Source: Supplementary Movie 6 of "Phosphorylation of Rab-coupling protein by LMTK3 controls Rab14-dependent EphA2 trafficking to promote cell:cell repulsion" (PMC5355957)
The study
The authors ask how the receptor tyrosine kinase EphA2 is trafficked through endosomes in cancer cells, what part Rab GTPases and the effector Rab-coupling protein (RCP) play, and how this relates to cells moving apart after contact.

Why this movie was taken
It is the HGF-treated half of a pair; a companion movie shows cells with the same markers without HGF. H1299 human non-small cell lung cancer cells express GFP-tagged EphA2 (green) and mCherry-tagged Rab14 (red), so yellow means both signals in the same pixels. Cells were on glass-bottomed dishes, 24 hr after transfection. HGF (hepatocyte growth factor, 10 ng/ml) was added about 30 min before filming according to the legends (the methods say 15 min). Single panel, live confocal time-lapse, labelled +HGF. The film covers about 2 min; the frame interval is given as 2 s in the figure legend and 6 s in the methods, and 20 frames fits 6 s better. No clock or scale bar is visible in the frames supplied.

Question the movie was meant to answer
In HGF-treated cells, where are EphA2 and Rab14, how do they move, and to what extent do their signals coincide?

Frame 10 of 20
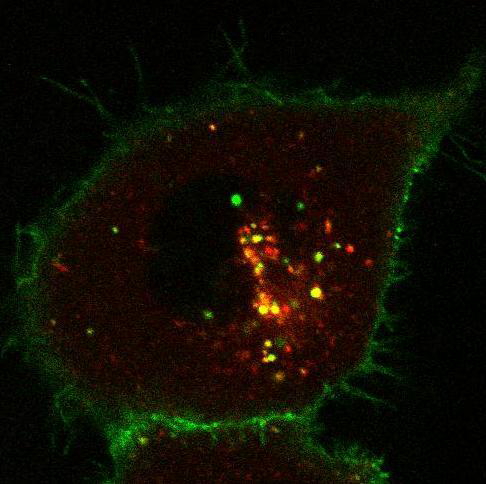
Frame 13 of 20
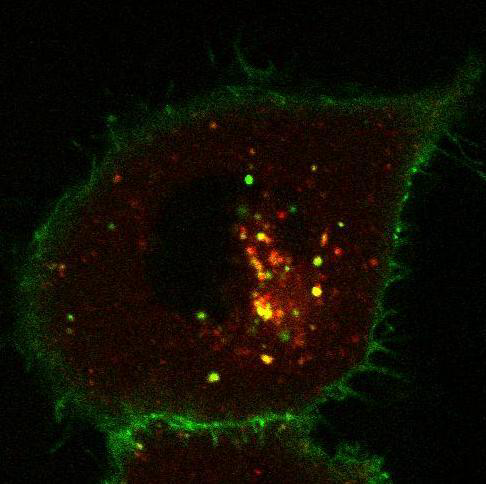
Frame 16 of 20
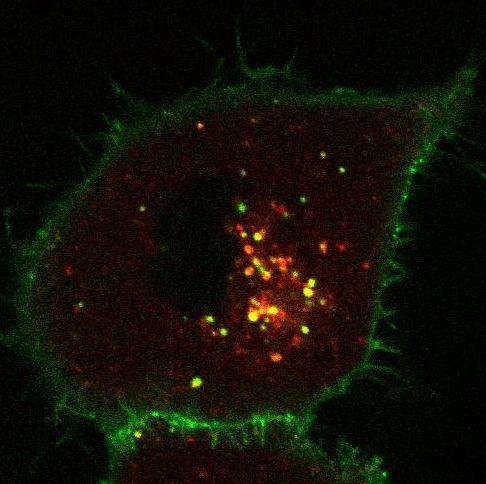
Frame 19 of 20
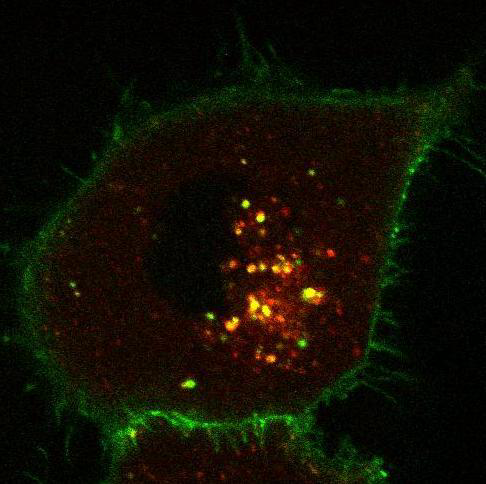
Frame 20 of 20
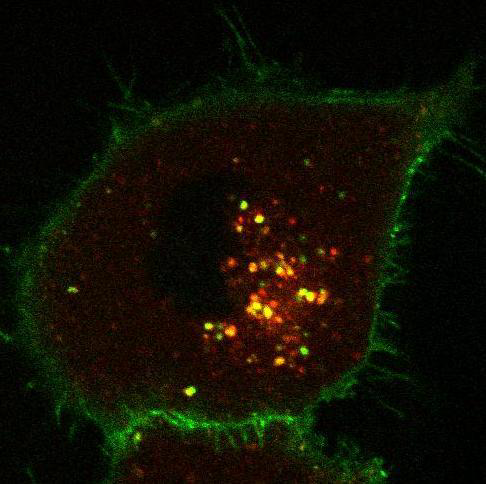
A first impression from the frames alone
An EphA2-rich vesicle appears to acquire Rab14 without a resolved fusion partner. Seen: the vesicle is almost purely EphA2 when it sharpens by frame 16, then carries both markers in frames 19 and 20. The earlier note measured Rab14 more than doubling while EphA2 rose by about a third, and no separate Rab14 spot is resolved next to it. Established: Rab GTPases can be recruited from cytosol onto membranes, and the cell shows a cytosolic Rab14 haze. Inference: this could be conversion of a Rab14-free EphA2 endosome into a Rab14 compartment, which would make the Rab14-poor class a precursor. The recorded gain lasts only two frames.

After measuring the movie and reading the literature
One receptor vesicle turns Rab14-positive; cause untested
One vesicle carrying the receptor EphA2 really changes from mostly green to yellow in the last three frames of a cancer cell movie, but single-plane images at 6-second steps cannot show whether it recruited Rab14, met a hidden Rab14 vesicle, moved in depth or was replaced by another vesicle.

A vesicle at the nuclear edge of an HGF-treated lung cancer cell carries EphA2 and takes on Rab14 colour at the end of the film. What cannot be run here comes first: there is no z-stack, no measured offset between colours and no later footage, so the cause is untested.

Seen: in this one vesicle, from frames 16-17 to 19-20, Rab14 signal rises about 2.5-fold and EphA2 about 1.4-fold (ratio 0.37 to 0.69). The rise begins at frame 18. Brightness is steady, a yellow neighbour stays yellow and nearby resolved Rab14 spots are not used up. Of 18 strictly tracked vesicles starting EphA2-rich, 1 gained this much, and it is this one. Some red was already there at frame 16, barely above the greenest vesicle in the cell.

Several measurements cut against conversion. The vesicle keeps sharpening to frame 19, its ratio follows its width (rho -0.79 over 8 frames), and it jumps 9 pixels during the change. A second vesicle, missed by the strict set, goes 0.30, 0.63, 0.24 over three frames. Without HGF, 2 of 18 tracks gain as much; the one inspected returns from 1.11 to 0.63. Changes that reverse within seconds fit mixing, exchange or brief pairing better than stable maturation.

Other measurements cut against my own first explanation. If coming into focus made vesicles yellow, most sharpening vesicles should redden. Only 2 of 8 tracks did in this movie and 1 of 7 in the companion; median changes were 0.0 and 0.04. Pooled changes show no coupling (rho 0.03, n=426). Exchange also has a cost, since no second green candidate is visible beside the target. I therefore withdraw 'artefact'. I give about 50% to a change of contents of the optical section (depth or exchange), 25% to cytosolic recruitment, 22% to an unseen Rab14 partner. These are judgements, not measurements.

The source paper already says, as a population result, that HGF sends EphA2 into Rab14 endosomes, and its model draws that route. Its stills end before this event. Rab14 as a stage that recycling cargo enters is known for transferrin. What remains new is one vesicle's time course, too little to call the EphA2-rich class a precursor. Fast two-colour z-stacks with bead calibration, over many such vesicles and several minutes, would decide.

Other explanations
1. Rab14 recruited from cytosol onto this EphA2 vesicle (conversion), about 25%. For: red rises more than green, centroids within about 1 px, gain beyond the scatter of 17 other tracks, no resolved red partner lost, and sharpening alone usually does not redden (2 of 8). Against: one event, 3 frames, end of film; red already weakly present; reversible changes in two other vesicles. 2. Fusion or tethering with a Rab14 carrier that is unresolved or out of plane, about 22%. For: Rab14 puncta lie within about 15-20 px, z unseen, pairing is reversible in other vesicles. Against: listed in-plane red puncta persist. 3. Gain, bleaching, saturation or codec error, about 3%: blue error at the spot is 12-29 units while red rises by nearly 60; frame means stable.

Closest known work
Nearest: PMC5355957 (source, opened in passages) - same cells and markers; HGF moves EphA2 into Rab14 endosomes as a population. Left as new: only the time course of one vesicle gaining Rab14 signal. PMC3383995 (opened in passages) - live transferrin passes a Rab14 stage after Rab5 and before Rab11, overlap greatest at 20-30 min; different cargo, and averaged overlap rather than one vesicle's Rab14 gain in the passages read. PMC8613289 (opened in passages) - HGF brings EphA2 endosomes with Rab17 to the nuclear surface in H1299 cells; no Rab14 passage was returned. PMC10987540 (opened in passages) - Rab14 endosome buds at Golgi-endosome contacts; different question. Not opened, abstract openings only: PMC4560775, PMC8635980, PMC11914609, PMC4363425, PMC5560749.

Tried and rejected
General focus-dependent colour as the cause: tested and not supported (2 of 8 sharpening tracks redden here, 1 of 7 in Movie 5; pooled rho 0.03 and -0.02; across spots rho 0.02 here but -0.42 in Movie 5). My earlier label 'artefact' is therefore withdrawn. A Gaussian axial-offset model gave 0.21-0.53 sigma before bleed correction but is uncalibrated, and frame 19 does not fit because it was normalised to full focus. Global gain, bleaching, saturation and stage drift (cluster shift about 1.5 px or less) rejected. First tracker made linking errors in the cluster.

